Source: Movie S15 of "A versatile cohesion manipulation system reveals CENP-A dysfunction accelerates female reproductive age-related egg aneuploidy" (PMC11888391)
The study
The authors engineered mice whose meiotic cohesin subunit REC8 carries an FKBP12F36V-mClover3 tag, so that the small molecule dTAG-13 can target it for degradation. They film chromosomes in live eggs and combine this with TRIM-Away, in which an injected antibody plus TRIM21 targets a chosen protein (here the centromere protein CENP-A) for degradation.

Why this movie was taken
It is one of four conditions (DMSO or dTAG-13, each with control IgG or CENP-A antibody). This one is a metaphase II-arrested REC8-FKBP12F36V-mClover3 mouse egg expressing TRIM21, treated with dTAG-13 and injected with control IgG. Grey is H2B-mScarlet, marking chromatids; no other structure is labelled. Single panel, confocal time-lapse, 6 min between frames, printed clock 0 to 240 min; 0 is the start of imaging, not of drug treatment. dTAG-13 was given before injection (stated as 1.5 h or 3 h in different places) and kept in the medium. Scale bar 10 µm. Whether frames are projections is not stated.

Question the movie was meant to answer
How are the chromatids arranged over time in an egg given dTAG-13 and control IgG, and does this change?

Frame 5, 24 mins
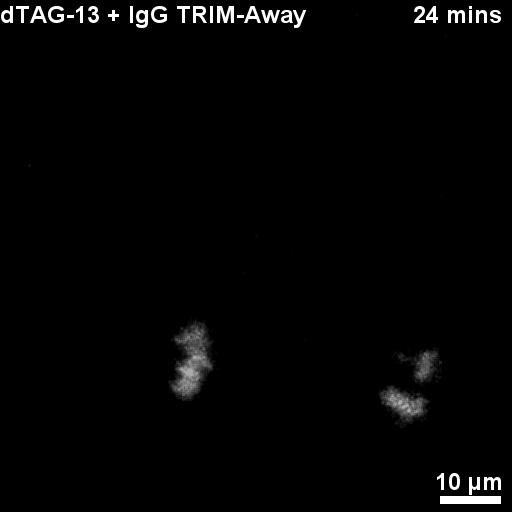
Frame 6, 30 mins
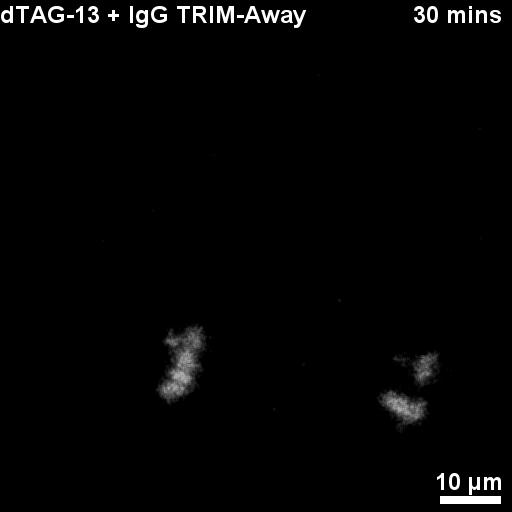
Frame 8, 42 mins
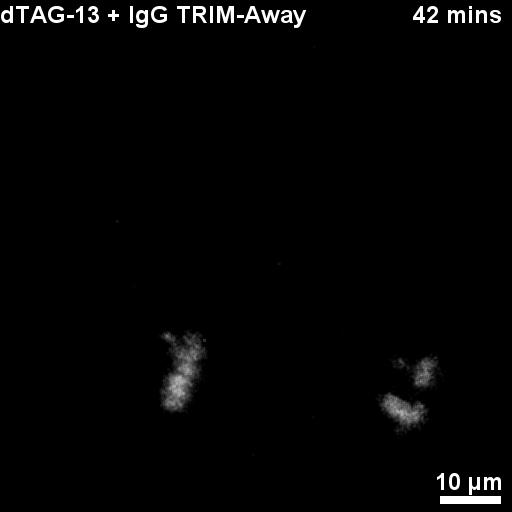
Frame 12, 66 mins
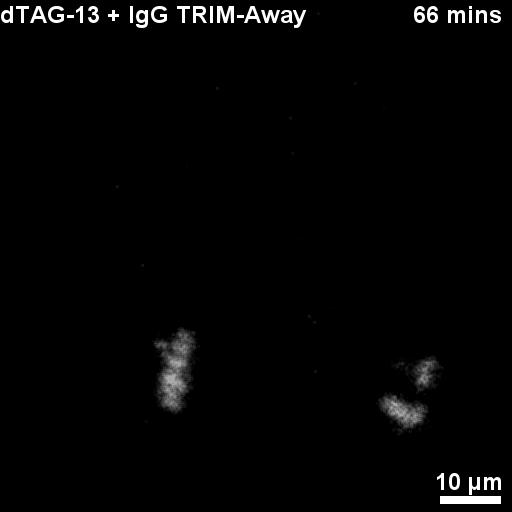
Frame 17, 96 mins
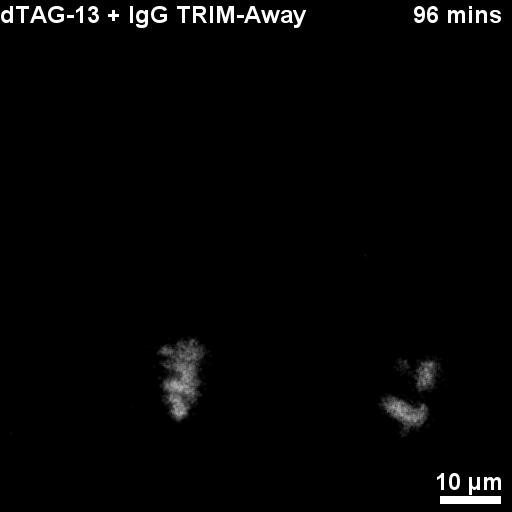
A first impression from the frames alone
One small chromatin piece keeps leaving the plate at the same end and on the same side, and rests about 4-5 µm off the midline. Frames: a point at 18 min becomes an arm at 30 and is nearly detached at 36. It runs to about 7 µm at 78, again to about 6 µm at 174, and is still off the plate at 204-210. Between runs it settles at a similar standoff and a similar distance from the plate's end. It never visibly runs to the other face. Knowledge: a chromatid or pair attached to one pole is pulled poleward by its kinetochore while arm-directed forces push it back. Inference: a stable standoff with occasional poleward runs suggests a preferred balance point for one mono-oriented chromatid or pair, rather than random escape of different chromatids. It being the same piece throughout is probable, not shown.

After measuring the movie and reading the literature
One chromatin piece lingers beside the chromosome plate
In one mouse egg given a cohesin-degrading drug, a small piece of chromatin stayed at one spot on one side of the chromosome plate for 31 of 41 frames (three hours), made two brief outward trips and came back both times; why it stays there is untested.

The tests that would settle this claim cannot be run here: no centromere, spindle pole, 3D stack or faster sampling is available, and only one egg shows it. The one test of a preferred balance point came out inconclusive (P=0.07).

When sisters lose cohesion in a metaphase II egg, freed chromatids can scatter or stay near the equator. In this egg one piece of chromatin stays. For 31 of 41 frames (30-210 min) it projects from, or sits beside, the upper end of the plate, on the face away from the presumed polar body. The upper left edge passes 4.2 µm in 22-24 of 31 frames; eight other edge bands never do. It is wholly separate in only 5 frames. It makes two main trips, to 6.1 and 5.5 µm, and returns from both. Polar-body fragments keep their spacing to 0.07 µm, so drift is not the cause.

Two parts of the first reading fall. The 4-5 µm standoff is roughly the tip: the centre has a median of 3.6 µm and 9 of 31 frames lie at 4-5 µm, against a plate half-thickness of 2.5-3 µm. And it does not keep leaving; it stays at the edge until about 216 min. Its distance also follows plate tilt and length, though rigid tilt explains only about 17% of the variance.

What the piece is remains open. Its small area favours a single chromatid slightly (55%), but its area depends on threshold and the brightness share of one object varies several-fold in companion movies, so a pair cannot be excluded. That it is one piece throughout is likely, not shown.

None of five other movies shows a piece held this way. In S6, S11 and S16, 17 of 25 linked tracks reach 10 µm or more, which argues against a general standoff near the plate; 8 of 25 peak at 5.7-8.5 µm, and pieces touching the plate escape the measure. A DMSO egg also sends a piece out and recovers it. The behaviour cannot be assigned to dTAG-13.

The paper shows what appears to be this egg, piece included, in Fig. 5A, and reports only modest scattering and chromatid counts. The same laboratory already found that most chromatids freed by partial REC8 loss stay near the equator for 3 h and that about 62% of misaligned ones realign (PMC9858517). What is left is one well-resolved example of known behaviour.

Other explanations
1. Intact but poorly attached pair (about 40%; cannot be separated without centromeres). For: a DMSO egg (S5) also loses and recovers a piece. Against: small area, weak evidence.
2. Different chromosomes taking turns (about 20%). For: touching the plate in 26 of 31 frames, position spans 2.4 µm. Against: no other site passes 4.2 µm in frames 6-36.
3. An arm of a plate chromosome revealed by rotation (about 10%). For: correlation with tilt and plate length. Against: true gaps in 5 frames; tilt geometry explains about 17%; plate width uncorrelated (rho 0.07).
4. True balance point (about 12%). Against: value was the tip; random-walk test P=0.07; 17 of 25 linked tracks in S6, S11 and S16 reach 10 µm or more. Not against: 8 of 25 peak at 5.7-8.5 µm (tracks include fragments of the same piece, and pieces touching the plate are missed).
5. Drift, noise or splicing (<3%): checks.
These overlap and do not sum to 100%.

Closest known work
Nearest: PMC9858517 (opened, keyword passages; same laboratory). After partial REC8 TRIM-Away in metaphase II mouse eggs with actin intact, most single chromatids stay near the equator over 3 h and about 62% of misaligned ones realign, tracked in 3D. Same: arrest stage, time scale, lingering, return. Left as new: only this one trace of a piece holding one site on one side for 3 h; its supplementary movies and figures were not opened.
PMC3898714 (opened, passages): REC8 cleavage in meiosis I oocytes; chromatids move from end to end of the spindle.
PMC4742958 (abstract only): Kid/NuSAP polar ejection force in mitosis.
PMC6168270 (abstract only): cohesin decay in mitosis.

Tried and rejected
Jitter, duplicates and saturation. Tilt, width and length as causes: tilt contributes, length correlates. Mirror-image sister: not found. Set-point by autocorrelation (0.45 at lag 1, about 0 at lag 2), slope and reflecting walk: inconclusive. Chromatid counting by brightness share: rejected as unreliable after the re-test. Relative to S5 (4.2%), S6 (4.6%) and S11 (5.7%) the piece looks small, but gain, saturation and background differ; display equality with S13 and S16 is inferred. The detachment measure does find the obvious far pieces in S6, S11 and S16. In S5 the fitted plate axis swings, so its 5.5-9.5 µm is approximate; the gap itself is plain in a check. S14 not opened (limit of 5). Tests that could not be run: centromere count, pole distance, 3D track, faster sampling, population of eggs.

